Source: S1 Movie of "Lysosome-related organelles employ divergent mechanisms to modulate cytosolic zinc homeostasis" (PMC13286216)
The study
The authors vary dietary zinc in living C. elegans and examine gut granules, the lysosome-related organelles of intestinal cells that store zinc, along with the proteins that form them and the zinc transporters on them.

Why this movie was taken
It is the 0 μM zinc condition (no zinc supplement); a companion movie shows 200 μM zinc. Live worms were imaged by two-colour spinning-disk confocal microscopy with a 100× oil objective at room temperature. CDF-2, a zinc transporter of the gut granule membrane, carries a fluorescent tag (most likely mNeonGreen at the endogenous gene; shown in green). Nile Red, a dye fed to the worms and used as a gut granule marker, is most likely the magenta channel; the colour key is inferred, not printed. Single panel, a small, highly magnified field. The printed clock runs from 0 to 38 s over 20 frames, about 2 s apart. No scale bar is visible.

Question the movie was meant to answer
How do CDF-2-labelled structures behave over time without added zinc, and how does their signal relate to Nile Red?

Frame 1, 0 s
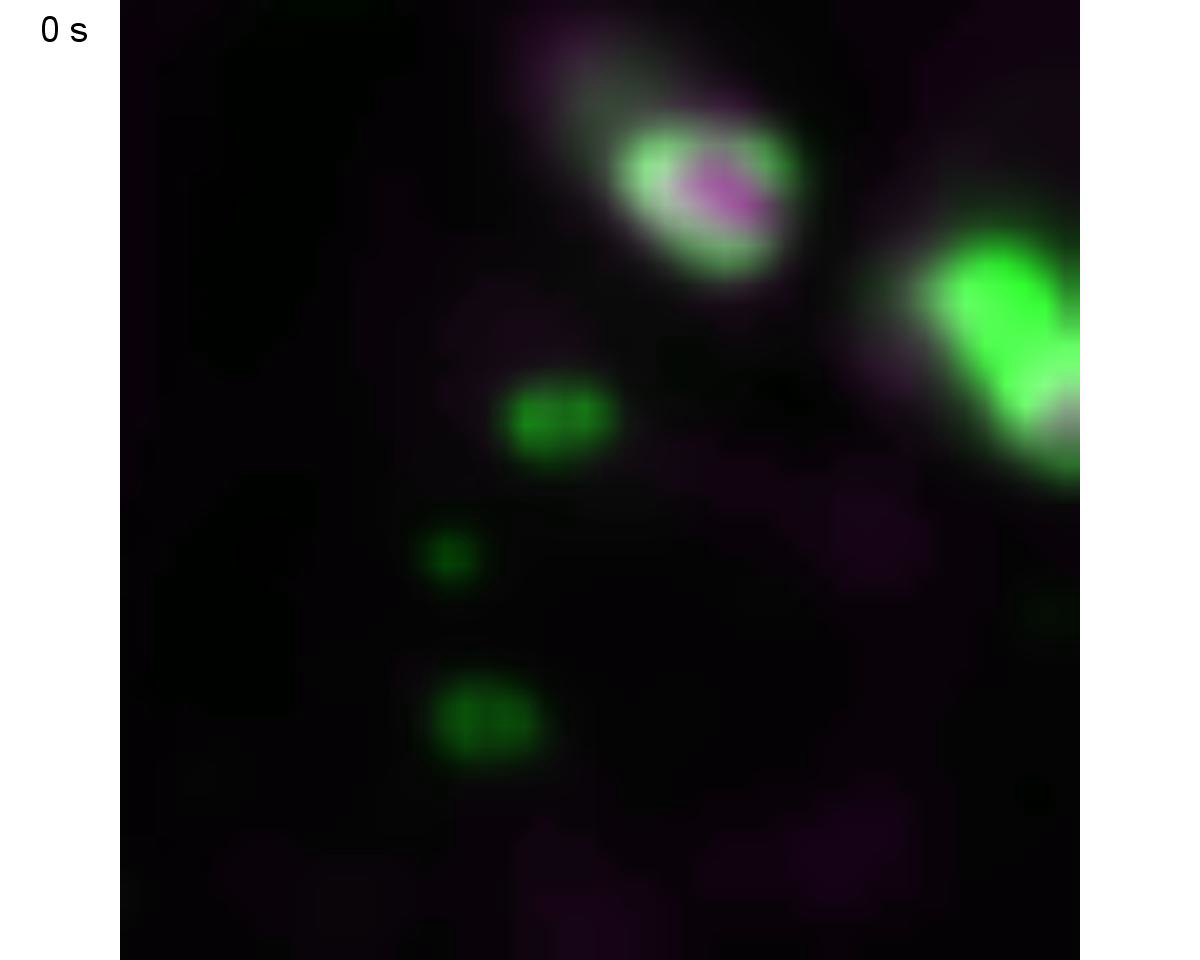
The gut granules of this worm's intestinal cells are lysosome-related organelles that store zinc. From earlier work, CDF-2 in the granule membrane moves zinc from the cytosol into the lumen, while ZIPT-2.3 returns it to the cytosol, so the balance of the two sets how much zinc is held. Also from earlier work, a granule pairs an acidified compartment with an expansion compartment that is small on control medium and enlarges in high zinc, as CDF-2-bearing vesicles are thought to fuse with it [PMC13692797]. The movie asks how CDF-2 structures behave over seconds when no zinc is added.

At the start, CDF-2 sits on at least two kinds of structure. One granule has a CDF-2 rim around a Nile Red-rich core, as expected for a membrane transporter enclosing a lumen that holds the dye. A larger neighbour, partly out of view, carries much more CDF-2 and also holds Nile Red, in one spot within its body and a stronger one toward the cut-off end. It may be separate compartments or touching organelles. Three smaller, dimmer bodies carry CDF-2 with little or no detectable Nile Red. They are probably vesicles delivering or recycling the transporter, or immature granules. One still frame cannot show whether they move, dock or fuse, and CDF-2 signal reports transporter, not zinc.

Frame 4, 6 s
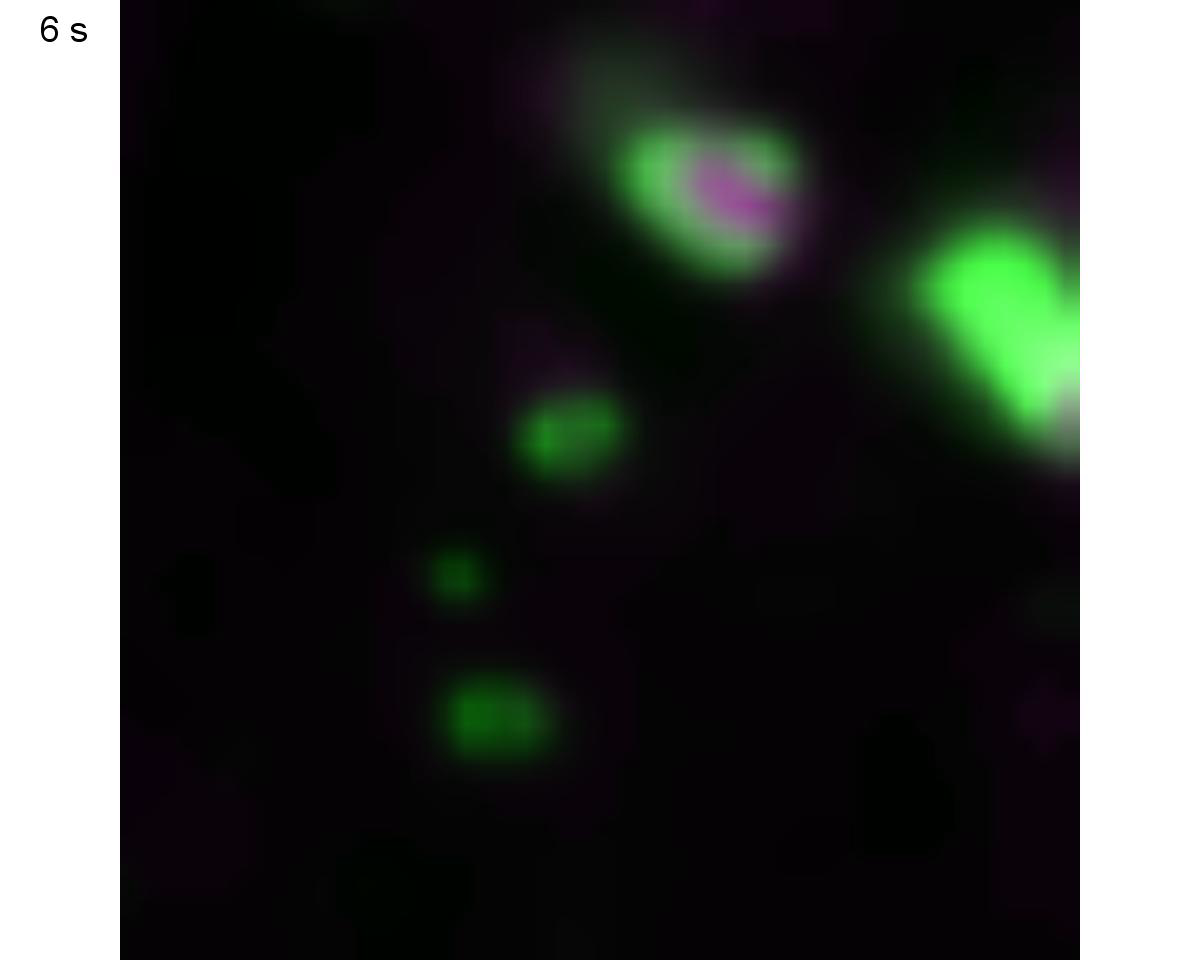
The small CDF-2 bodies stay separate from the granules over these six seconds, with no visible docking, fusion or budding. The smallest one and the larger one nearest the granule both drift toward the third by about a fifth of the larger one's length. The third hardly moves until all three shift slightly sideways together at the end. The shared shift is probably movement of the worm or cytoplasm. The earlier difference in drift suggests loosely confined organelles jostling in the cytoplasm, without the sustained run expected of motor-driven transport, although slow tethered movement is possible.

The smallest and third bodies still lack clear Nile Red. A very faint dye haze lies against the nearest body, on its side toward the granule, and overlaps it slightly. It could be a little dye in that body, or a separate dye-bearing organelle out of focus. In the granule, CDF-2 still curves around the Nile Red core but is weaker on the side facing the large neighbour, so the transporter may be unevenly distributed in the membrane, or the optical slice may miss part of it. Small brightness changes here do not establish gain or loss of transporter.

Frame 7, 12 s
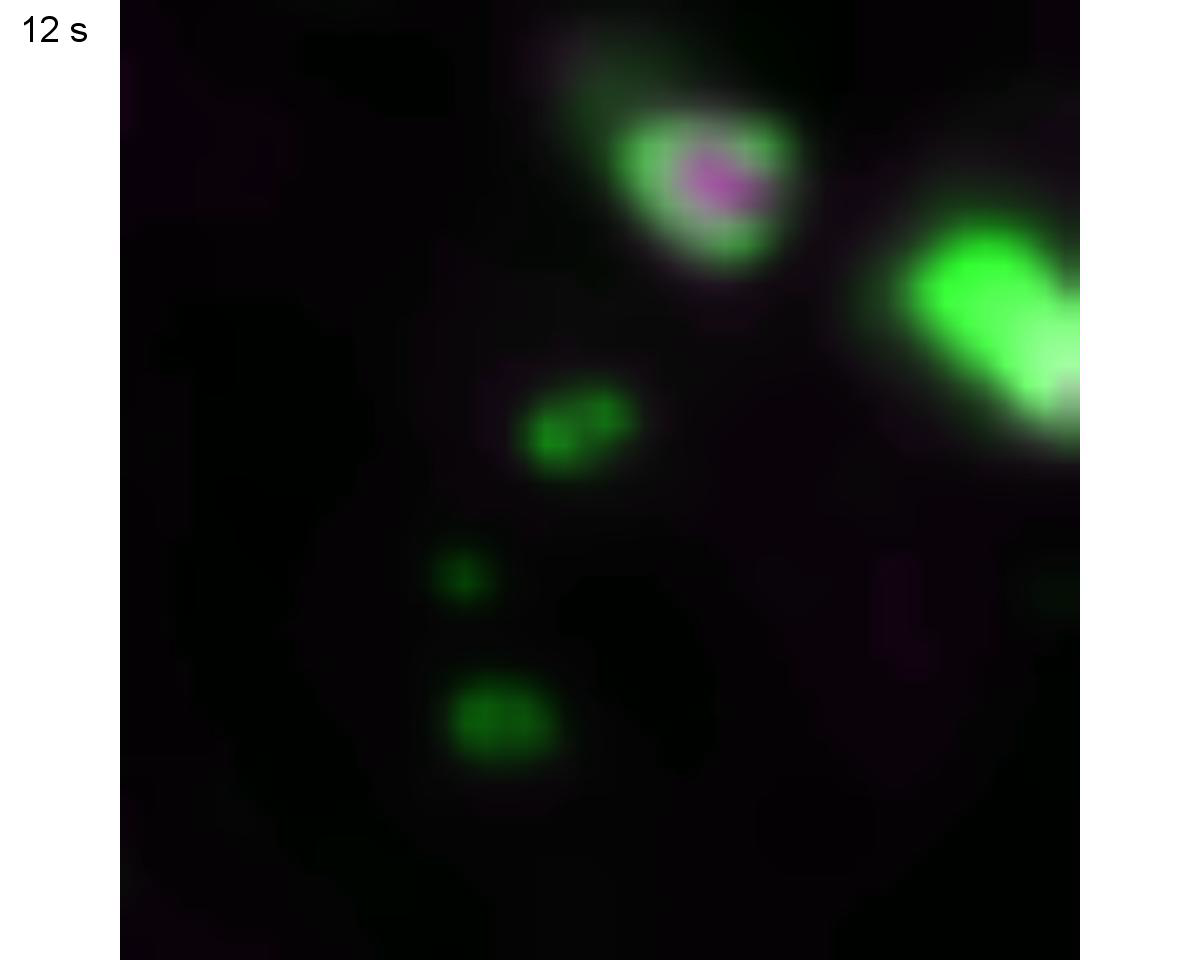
The small CDF-2 body nearest the granule now shows its two-part structure more clearly: CDF-2 concentrates in two unequal lobes with a dimmer waist, a shape faintly present since the start. It lengthens only slightly, and its long axis has turned by nearly 20 degrees since 0 s. The lobes could be two vesicles touching, one body beginning to divide or fuse, or the opposite walls of one membrane-bound body turning in the optical slice, which the rotation fits. They neither separate nor merge, so neither fission nor fusion is shown.

The other two bodies barely move, while the granule and its large neighbour shift slightly in a different direction. That small mismatch fits organelles jostling independently, and still no small body reaches the granule. The faint dye haze at the nearest one vanishes at 10 s and is weak again at 12 s; the others show no clear Nile Red.

The granule keeps its CDF-2 rim around the dye-filled core, so membrane and lumen remain distinct. A hazy CDF-2 patch persists against its far side, probably an adjoining compartment or a separate organelle out of focus.

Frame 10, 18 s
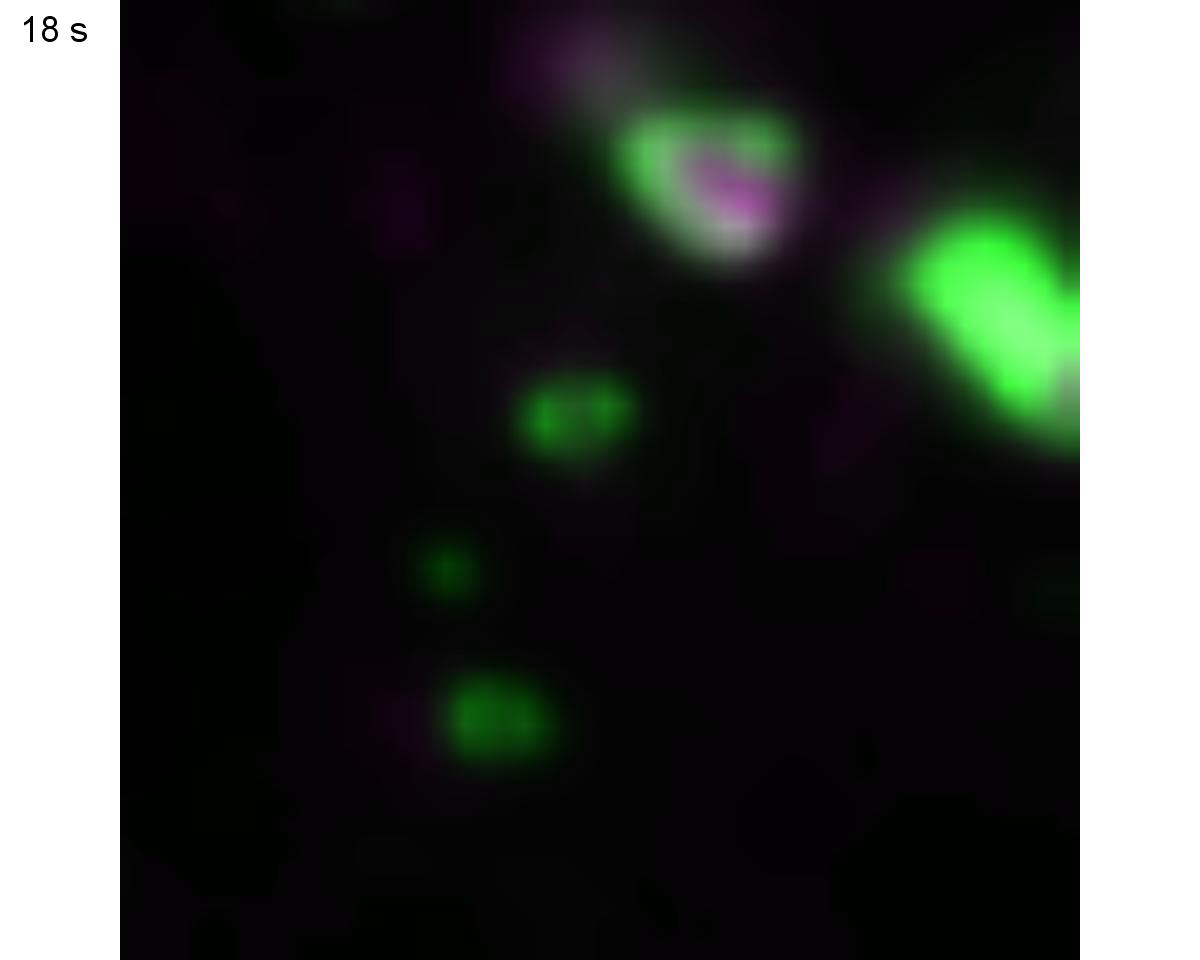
The small CDF-2 bodies still jostle in place rather than travel. The smallest edges toward the third until 16 s and has sprung back by 18 s, a reversal that fits confined or tethered motion better than a motor-driven run. The one nearest the granule remains one body: its two lobes look joined around a dimmer centre, favouring a single vesicle with CDF-2 in its limiting membrane over a dividing pair, though touching vesicles remain possible. At 14 s Nile Red brightens on this body, strongest at its edge toward the granule, then weakens by 16 to 18 s without quite disappearing. Either the body holds a little dye, or a dye-bearing organelle lies beside or above it. No small body docks.

In the granule, CDF-2 keeps much the same outline while the Nile Red core moves at 18 s toward the side facing the large neighbour, overlapping part of the rim. Dye-rich contents may be shifting or turning inside the lumen, but movement between exposures of the two channels could produce the same offset. The hazy far-side patch also brightens in Nile Red at 18 s, about as much as at 0 s. It is probably a neighbouring organelle that comes in and out of focus, and this gives no evidence of dye transfer.

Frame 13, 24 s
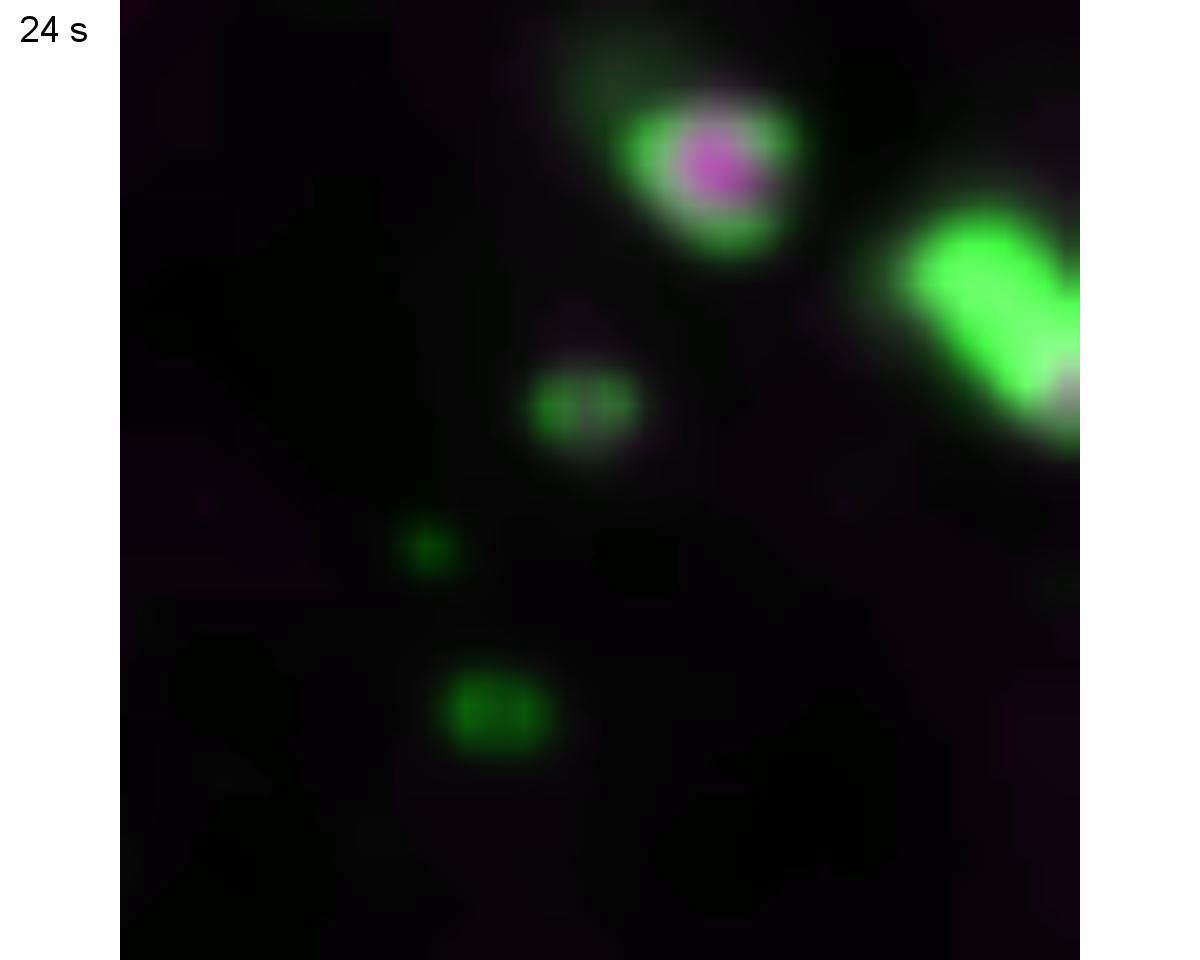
The granule's Nile Red-rich core wanders within a nearly unchanged CDF-2 outline. It is more central at 20 s, leans back toward the large neighbour at 22 s, and by 24 s sits centrally, against the side opposite the small bodies. This back-and-forth suggests contents moving inside a stable membrane, or motion between the two channel exposures, rather than lasting redistribution. Most of the far-side Nile Red seen at 18 s is gone by 20 s while the CDF-2 haze remains, which gives no support for dye transfer.

The body nearest the granule still shows two CDF-2 lobes that neither part nor merge. Faint Nile Red has stayed beside it at 20 and 22 s, and at 24 s it strengthens and sits centrally between the lobes, inside the CDF-2 outline. This repeats the rise at 14 s and fits a small dye-containing lumen, as in an immature granule, although a dye-bearing organelle overlapping it in depth would look the same.

The smallest body moves away from the third, mostly by 22 s, then pauses, as expected of confined or tethered motion. No small body docks.

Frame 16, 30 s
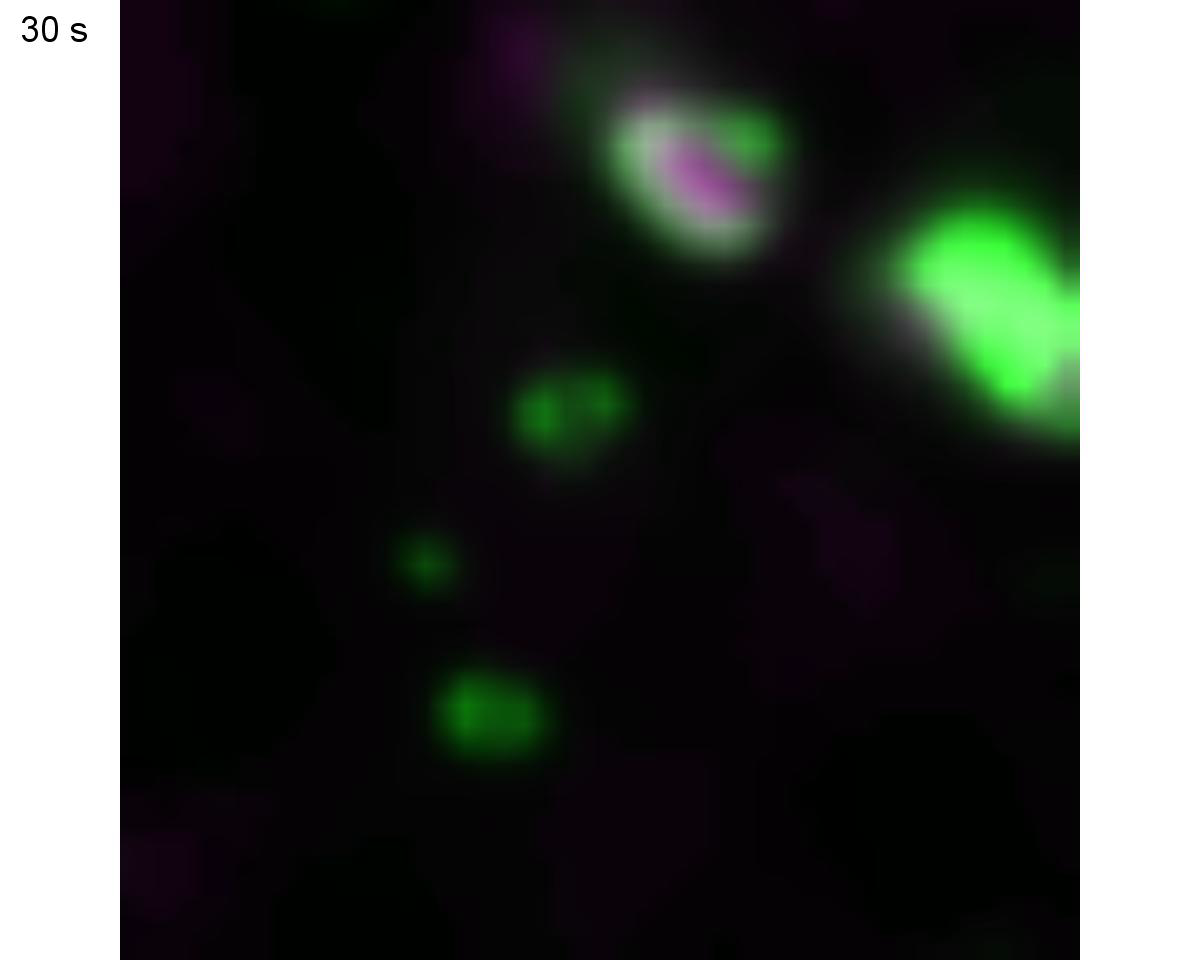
The granule's dye-filled core changes shape while CDF-2 keeps marking a stable membrane around it. Nile Red is compact at 24 s and by 28 s reaches slightly toward the gap in the rim facing the large neighbour. By 30 s it forms an oblique band about twice as long as wide, overlapping the rim. The CDF-2 lobe beside the gap looks set off by this band, but the CDF-2 pattern itself hardly changes and the lobe stays joined to the rest of the rim, which favours one continuous membrane. The lumen contents may be elongating or turning, and blur or movement between channel exposures could also contribute. Nothing detaches.

Faint Nile Red remains at the nearest small body through 28 s, when its peak lies at the body's edge, and falls close to background by 30 s. Dye seen over several frames argues against a momentary flicker, but its changing position leaves open either a weakly dye-bearing granule or a separate organelle moving past it. A dim CDF-2 arc still links its two lobes, favouring one vesicle.

The smallest body steps back toward the third only after 28 s, another reversal consistent with confinement or tethering. No small body docks.

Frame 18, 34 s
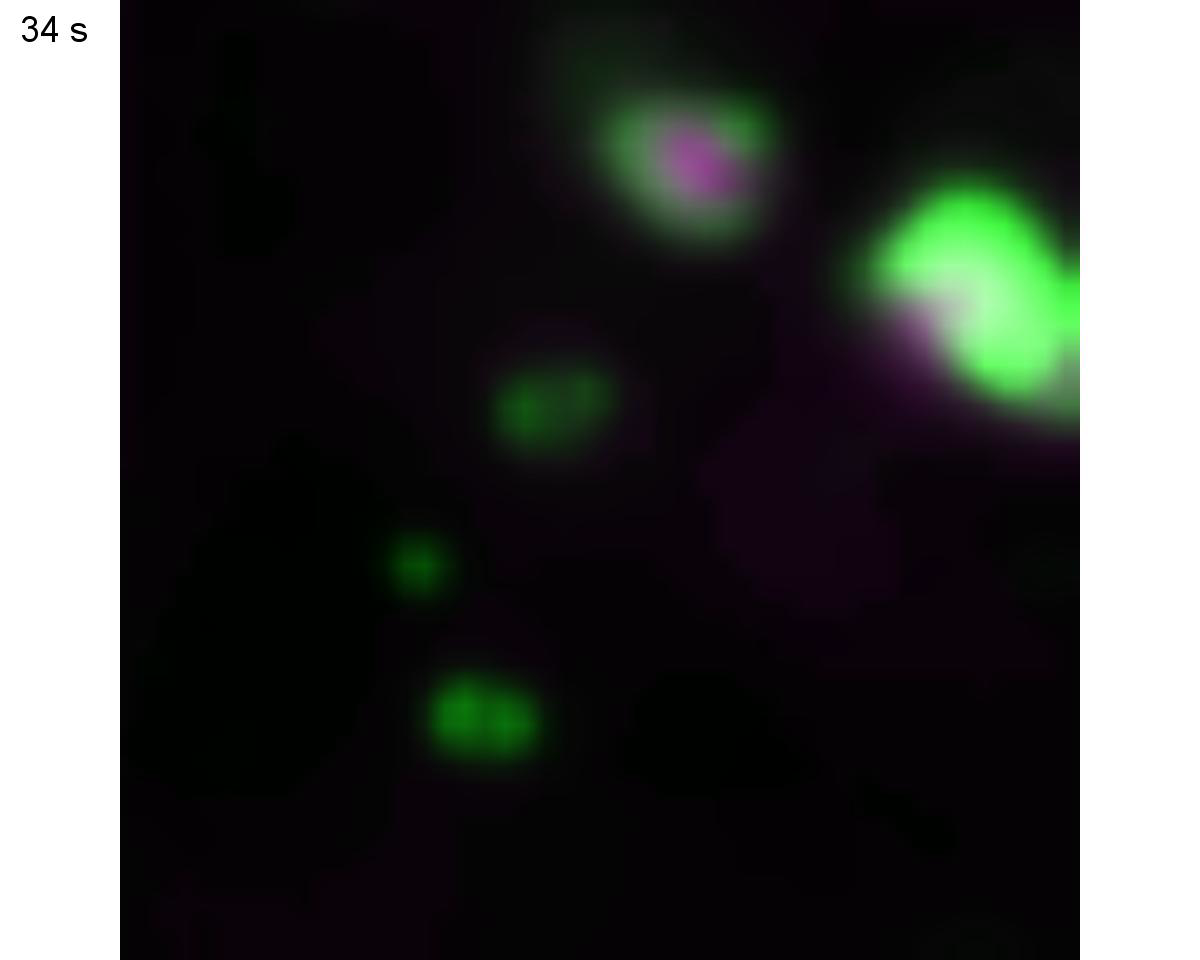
The large CDF-2-rich neighbour changes abruptly in both signals by 34 s: its Nile Red, present all along within its CDF-2, more than doubles, and a recess opens on the side facing the small bodies, with CDF-2 curving around the dye. This arrangement could be a dye-holding compartment pressed against a CDF-2-rich one, as in a two-compartment granule, or a separate organelle coming into focus. Between 32 and 34 s the neighbour's bright CDF-2 area also grows by about a fifth, the granule and nearest small body lose more than a quarter of their CDF-2 signal, and the third and smallest bodies brighten. Such opposite changes at the same moment, with a shift of the group, make a small tilt or focus change more likely than dye uptake or CDF-2 loss.

In the granule, the dye-rich core shortens again. CDF-2 still arches over it, linking the lobe to the rim as before.

The third body's two CDF-2 lobes, faint since the start, now stand out more clearly. They are probably opposite walls or touching vesicles, with no separation. The smallest keeps its spacing from it. No small body docks or gains clear Nile Red.

